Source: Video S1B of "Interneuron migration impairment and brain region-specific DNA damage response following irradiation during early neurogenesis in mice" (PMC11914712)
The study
The authors irradiate pregnant mice (1 Gy X-rays, or sham 0 Gy) at embryonic day 11 (E11) and examine how DNA damage affects progenitor cells of the dorsal and ventral embryonic forebrain, and the interneurons that arise ventrally.

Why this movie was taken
To film interneurons live in an acute coronal brain slice (300 µm thick) from an E13.5 Nkx2.1-eGFP reporter embryo. Green is EGFP in cells of the Nkx2.1 lineage, which includes interneurons born in the medial ganglionic eminence. Video S1 has two parts, A (non-irradiated) and B (irradiated at E11); from file order this is probably B, but nothing in the frames confirms it. Single panel. Two-photon imaging, z-stacks spanning 72 µm, one every 10 min for about 6 h (36 frames). Scale bar 100 µm. The paper tracked cells in two migration streams, the marginal zone and the intermediate zone; they are not labelled in the frames.

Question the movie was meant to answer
How do the labelled interneurons move within the slice over several hours, and does their movement compare with that in the other condition?

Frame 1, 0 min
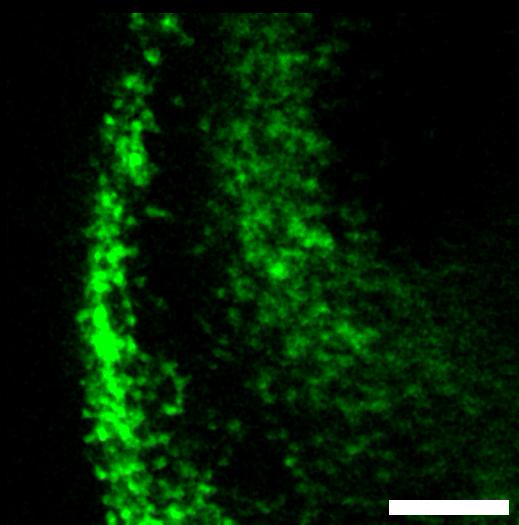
Interneurons born in the medial ganglionic eminence are already spread through the lateral wall of this E13.5 forebrain slice, in two separate streams. The EGFP marks the Nkx2.1 lineage and persists here in cells far from their birthplace, so it reports origin rather than current Nkx2.1 expression. A dense, narrow band lies along what is probably the pial surface, matching the marginal zone stream. A broader, looser and dimmer population runs deeper, matching the intermediate zone, and fans out toward what is probably the ventral telencephalon that supplies it. Between them lies a strip roughly 70–100 µm wide with few labelled cells, probably the forming cortical plate, which interneurons at this age usually avoid. One short elongated cell, about 15 µm long, lies just inside the marginal zone and points across the strip, though a still frame cannot show whether it is crossing. The dark region beyond the deep stream is probably the ventricular zone and ventricle.

In other work, these neurons migrate tangentially by extending a branched leading process and then pulling the nucleus forward in jumps (PMC5847171), guided by cues such as Cxcl12, which at E13.5 is expressed in the meninges and along the deep route (PMC3287125). The movie tests whether this motility continues, and whether irradiation two days earlier, if this is the irradiated slice, alters speed or direction. Both routes are populated now; movement remains to be seen.

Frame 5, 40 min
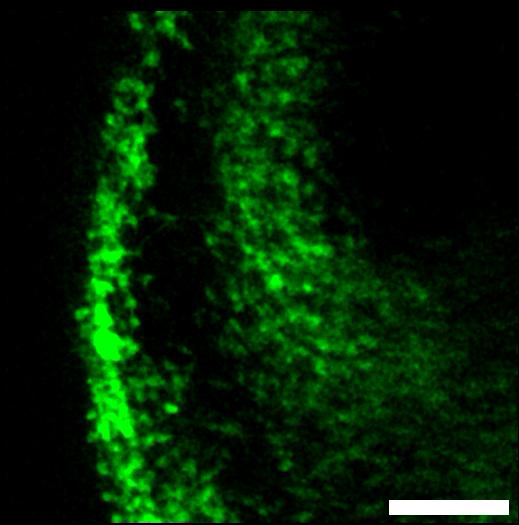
Interneurons in the deep stream are rearranging faster than those along the pia, though no net advance of either stream can be read yet. Over 40 min the mesh of labelled cells in the probable intermediate zone changes from frame to frame, and many profiles lie obliquely along the path from the ventral side, as expected of cells with leading processes along their route. But two bright landmarks there, a compact cell and a nearby cluster, both shift about 10 µm ventrally while the marginal zone hardly moves. Such a shared shift suggests that the tissue is deforming or settling, rather than cells migrating backwards.

The marginal zone stream keeps its outline and its brightest cluster, although crowding could hide movement within it. The elongated cell in the sparse strip has not crossed. Its body is fainter, and a thin process now seems to reach toward the deep stream, probably a leading process exploring, though a change in focus could also reveal it.

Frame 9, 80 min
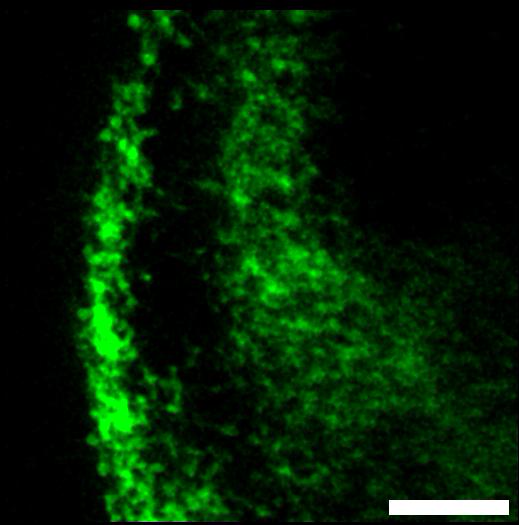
Labelled interneurons at the stream margins are probably sampling the sparse strip, while the streams keep their separation. At the edge of the deep stream, a protrusion appears by about 60 min and by 80 min reaches roughly 20 µm toward the pia. Farther dorsally, a cell at the same edge brightens from 50 min on and by 80 min points a process about 15 µm dorsally and toward the pia. A short spike also projects inward from the marginal zone from 60 min. These look like leading processes, whose probing helps a migrating interneuron choose its next direction, but no cell body visibly follows any of them yet.

The faint process in mid-strip lies nearer the deep stream at 60–70 min, then nearly disappears. It may have extended and retracted, or left the imaged depth. Two small round cells stay put for the whole 40 min, one near the marginal zone and one in the dorsal strip, although the dorsal one extends a short process of its own at 80 min. So not every labelled cell is moving.

The compact deep landmark drifts another few micrometres ventrally, then blends into the mesh, which still fits slow tissue settling. Neither stream shows a net advance.

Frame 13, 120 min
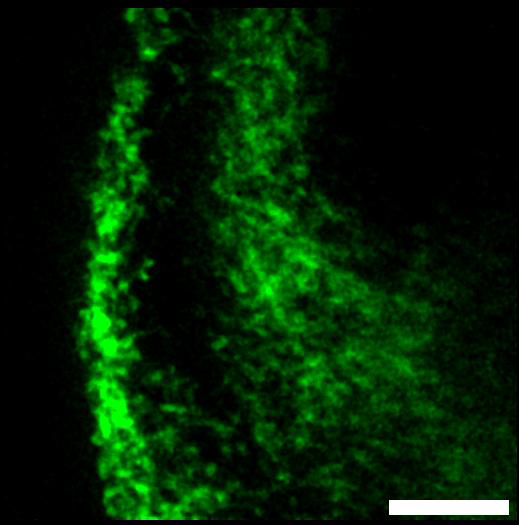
Interneurons in the dorsal part of the sparse strip now give the first likely movement of a cell body. The deep-edge cell that extended a process at 80 min dims by 90 min, while an elongated body appears about 20 µm away, where that process pointed, and stays near there to 120 min. The sequence fits nucleokinesis, in which actomyosin contraction helps drive the nucleus into the leading process (PMC5847171). But the round cell nearby had also reached toward this spot, and frames 10 min apart cannot prove which cell it is.

That round cell keeps its place until 110 min, when a thin process about 40 µm long joins it to the deep stream. At 120 min its bright body is gone and fainter profiles lie on either side, one of them along the process.

Farther ventrally, a possibly forked process about 40 µm long at 100 min is followed at 110 min by a compact body about 20 µm nearer the pia, which then pauses, a second candidate jump. The protrusion seen at 80 min is still out at 100 min, then withdraws roughly 15 µm into the stream, more like a failed probe. A round cell near the marginal zone stays put, and neither stream clearly advances.

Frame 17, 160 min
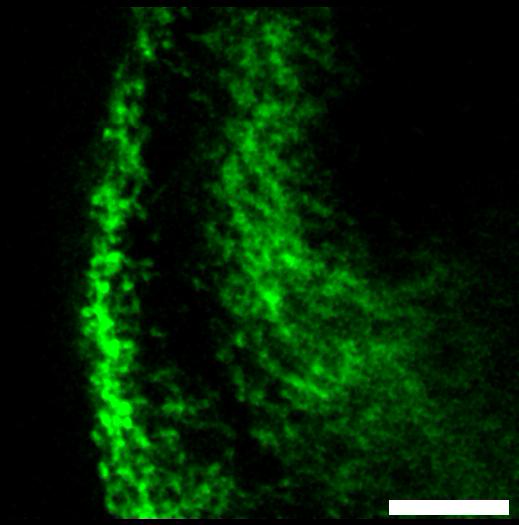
An interneuron in the dorsal sparse strip may be heading back toward the deep stream. A compact body lies on the line of the thin process seen at 110 min from 130 to 150 min, roughly 15 µm from where the round cell had been, and by 160 min it is elongated and another 5 µm or so deeper. A cell following its own leading process would look like this, though a fainter body nearer the marginal zone is another possible successor. The cell that appeared in mid-strip at 90 min rounds up and pauses at 130–150 min, then stretches into a thin oblique profile toward the marginal zone.

Farther ventrally, a short, bar-shaped cell just inside the marginal zone shifts about 10 µm inward between 130 and 160 min, while round neighbours hold their places and then dim. The body thought to have jumped toward the pia is not clear after 130 min, so that jump is not confirmed.

In the deep stream, oblique files stand out, including one about 40 µm long at 130 min and a slender streak at the ventral bend at 160 min. Profiles are no better aligned overall than at 30 min, so these are probably passing chance rows or short-lived chains rather than growing order. Neither stream clearly advances.

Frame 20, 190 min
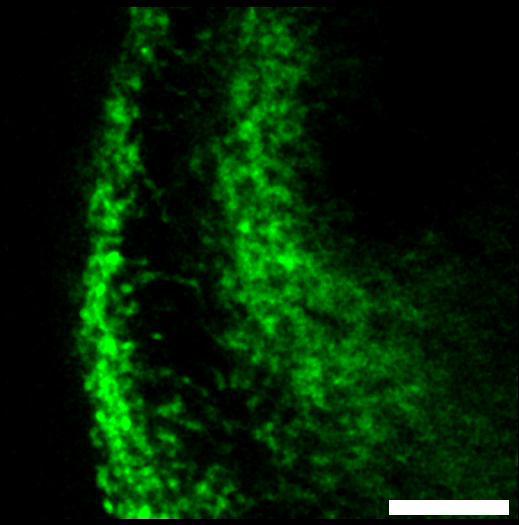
An interneuron, or two meeting end to end, now has a process across much of the sparse strip, the clearest bridging shape so far. At 160 min only faint spots lie there. Short segments appear near the marginal zone and in mid-strip at 170 min, lengthen by 180 min, and form one thin, arched line about 50 µm long at 190 min. This fits leading-process growth, though an existing process could also have come into focus. No cell body can be seen travelling along it, so this is reaching, not a proven crossing.

Farther dorsally, the cell that may have turned back toward the deep stream lies about 8 µm deeper at 170 min than at 160 min, then dims at that stream's edge by 180 min. If it is one cell throughout, it has covered nearly 30 µm in an hour, in steps and pauses. The mid-strip cell that had stretched toward the marginal zone fades over the same time.

In the deep stream, the oblique files seen at 160 min give way to a mesh of compact profiles, and the streak at the ventral bend is gone by 170 min. A small round cell just inside the marginal zone holds its position, so the nearby changes are not simple sideways drift. Neither stream clearly advances.

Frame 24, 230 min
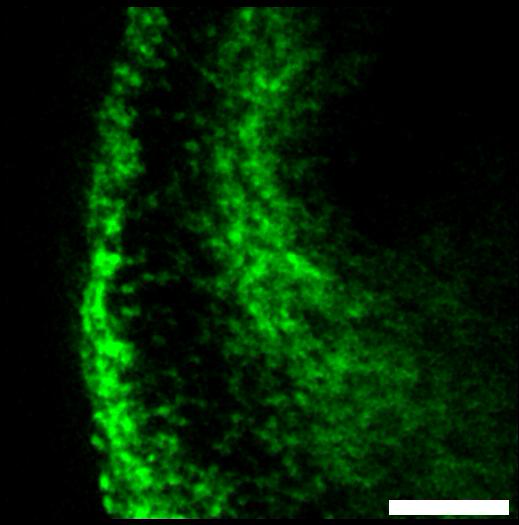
The interneuron process, or pair of processes, spanning the sparse strip loses its continuity but does not vanish. The thin line breaks into separate segments at 200 min, yet bright segments still lie along the same arc at 210–230 min and partly fill in again, with no cell body seen travelling along it. Partial retraction and regrowth fit, as does a thin process drifting in and out of the imaged depth.

A second candidate for a cell leaving the deep stream appears in the dorsal strip. At 220 min an oblique line about 40 µm long lies along that stream's edge; at 230 min it has a brighter, thicker part and a thin end reaching farther dorsally and toward the pia. This resembles an elongated interneuron behind its leading process, although the body is not sharply resolved. Two compact bodies in the dorsal strip, present from 200–210 min, hardly move.

At the ventral bend, labelled cells again form an oblique streak, about 30 µm long at 230 min, where a compact bright body lay at 190 min. It may be a cell elongating along the route, or neighbours overlapping. The small round cell beside the marginal zone still holds its place, and neither stream clearly advances.

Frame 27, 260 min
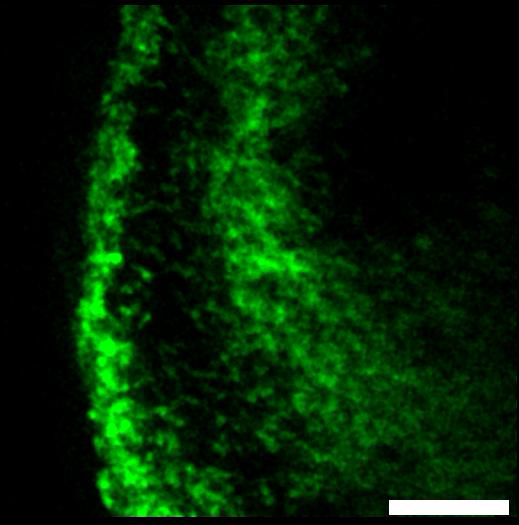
Interneurons on both sides of the sparse strip keep probing it, and more fine profiles now lie within it, but none can be followed from one stream to the other. In the dorsal strip, the thicker part of the oblique profile shifts roughly 10 µm farther dorsally and toward the pia between 230 and 260 min, while its outline thins into a line about 50 µm long. This slow slide along its own axis fits an interneuron advancing behind a leading process, although its body is never sharply resolved and overlapping processes could shift the brightness in the same way.

A thin, apparently forked process reaches inward from the marginal zone at 240 min, is fainter at 250 min, and at 260 min a line about 35 µm long lies in nearly the same place. This fits a leading process that is repeatedly remodelled, or one moving in and out of the imaged depth.

Just inside the marginal zone, a slender curved profile beside a small round cell becomes a compact body by 260 min. A nucleus entering its leading process could produce this, but so could a process shortening. In the deep stream, two parallel files blend into a mesh, while the streak at the ventral bend broadens into a band. Neither stream clearly advances.

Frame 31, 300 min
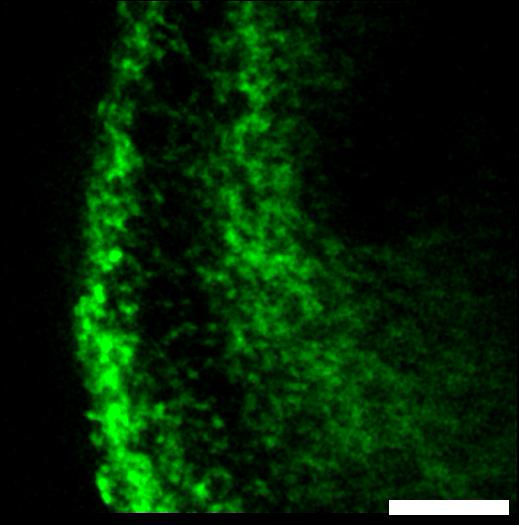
An interneuron at the edge of the deep stream gives one of the better hints of movement toward the marginal zone. A thin process leaves the stream at 280 min and arches about 40 µm into the sparse strip by 290 min. At 300 min its pial end is in nearly the same place, but its deep end has pulled away by roughly 10–15 µm and the remaining segment is brighter. A cell drawing its rear toward an anchored leading process would look like this, as would partial loss of focus, and no cell body is resolved.

In the dorsal strip, the brighter part of the oblique profile shifts about another 20 µm dorsally and toward the pia by 290 min, and at 300 min it lies among cells beside the marginal zone. That is about 20 µm per hour since 240 min, a plausible pace for an interneuron that pauses between steps, but merging with neighbours hides whether one cell completed the crossing.

The forked line below the marginal zone fades after 270 min. The body that looked compact nearby at 260 min is elongated again at 270 min, which weakens the nuclear-jump reading. A bright, bar-like profile in the marginal zone resolves into one stationary round cell. The bright band at the ventral bend disperses after 280 min, suggesting local reshuffling.

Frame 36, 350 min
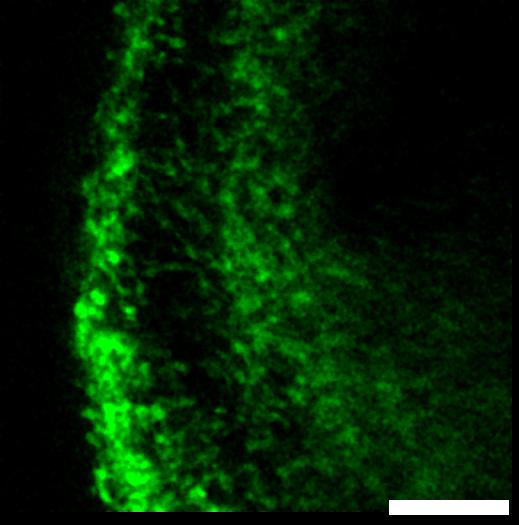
Interneurons send more fine processes into the sparse strip during this last interval, mostly from 330 min on. The clearest single cell appears at 320 min at the dorsal edge of the deep stream: a bright body with a thin process about 20 µm long pointing dorsally and toward the pia. Its process is lost by 330 min and the body edges only about 5 µm that way by 350 min, so it looks polarized but largely paused.

By 350 min several slanted profiles cross the middle and dorsal strip, their deep ends more ventral. That slant would suit cells leaving the deep stream while still heading dorsally, but travel the other way would look the same. Below them, a thin line about 45 µm long forms, again without a visible cell body. The arched process from 300 min breaks up by 320–330 min without delivering one. The round marginal zone cell stays put while an inward process extends beside it at 350 min.

The deep stream dims and loosens, which could be cells dispersing or a focal shift. Over nearly six hours its pial edge has crept roughly 10–15 µm toward the pia at middle and ventral levels while the marginal zone stays in place, a shift that tissue deformation could also cause. Speed, and any effect of irradiation, needs single-cell tracking and the companion movie.

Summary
Interneurons from the medial ganglionic eminence reach the cortex in separate streams. In other work, each extends a branched leading process and pulls its nucleus forward in jumps. Here, EGFP-labelled Nkx2.1-lineage cells already form two streams at 0 min, probably in the marginal and intermediate zones, with a sparse strip between them that is probably the forming cortical plate.

From 60 min, thin processes enter the strip and most fade or withdraw; one arched line about 50 µm long is clear at 190 min. The best candidates for moving cell bodies lie in the dorsal strip: a body appears about 20 µm along a process between 80 and 90 min, another seems to follow its process back to the deep stream (110–170 min), and an oblique profile shifts about 25 µm toward the marginal zone (230–290 min). Other possible jumps near 110, 260 and 300 min were not supported by later frames. Some round cells barely move. By 350 min the strip holds more slanted profiles than at the start.

Over the whole movie, the deep stream's pattern shifts slowly toward the pia at its bend and ventral fan, by about 5–10 µm per hour, and its pial edge creeps 10–15 µm that way. The marginal zone pattern does not shift.

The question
This movie answers the question only partly. Labelled interneurons extend and lose processes in the strip (80, 190, 260 and 350 min), and a few bodies in the dorsal strip probably move at roughly 20–30 µm per hour, with pauses. That is slightly below the averages of about 31–37 µm per hour measured in the neonatal marginal zone, where roughly 40% of cells were stationary (PMC3236753), but these few identities are uncertain. The two streams persist, and the slow shift of the deep one could be cells arriving or tissue deforming. Crowding, 10 min intervals and focal changes hide identity, and the image borders shift about 10 µm, suggesting drift correction, so small displacements are unreliable. The companion movie also keeps two streams and shows only a small pattern shift, but each condition is one slice, this slice's condition is unconfirmed, and labelling density differs. Comparing them needs single-cell tracks in both streams from several slices per condition.

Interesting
1. Cells in the dorsal strip seem to move both ways, one toward the deep stream (110–170 min) and one toward the marginal zone (230–290 min). Interneurons may exchange between routes rather than stay in one. Confidence is low to moderate. Sparse labelling, tracked in three dimensions every 2–3 min, would test it.

2. A thin line crosses mid-strip at 190 min, breaks into segments that stay on the same arc, and a continuous line lies within about 10 µm at 350 min. One process may persist and move in and out of the imaged depth, or cells may share a path along radial glia or axons. Confidence is moderate that the place is reused, low for the cause. A membrane reporter with labelled radial glia would separate these.

3. Profiles in the strip become more numerous by 350 min, as the deep stream first brightens until about 190–230 min and then dims. Interneurons may be starting to leave the deep stream as cortical cues change, slice culture may weaken their confinement, or focus may have drifted. Confidence is moderate for the increase, low for the cause. Counting processes through the full stack, with Cxcr4 blockade and freshly fixed age-matched brains, would help.

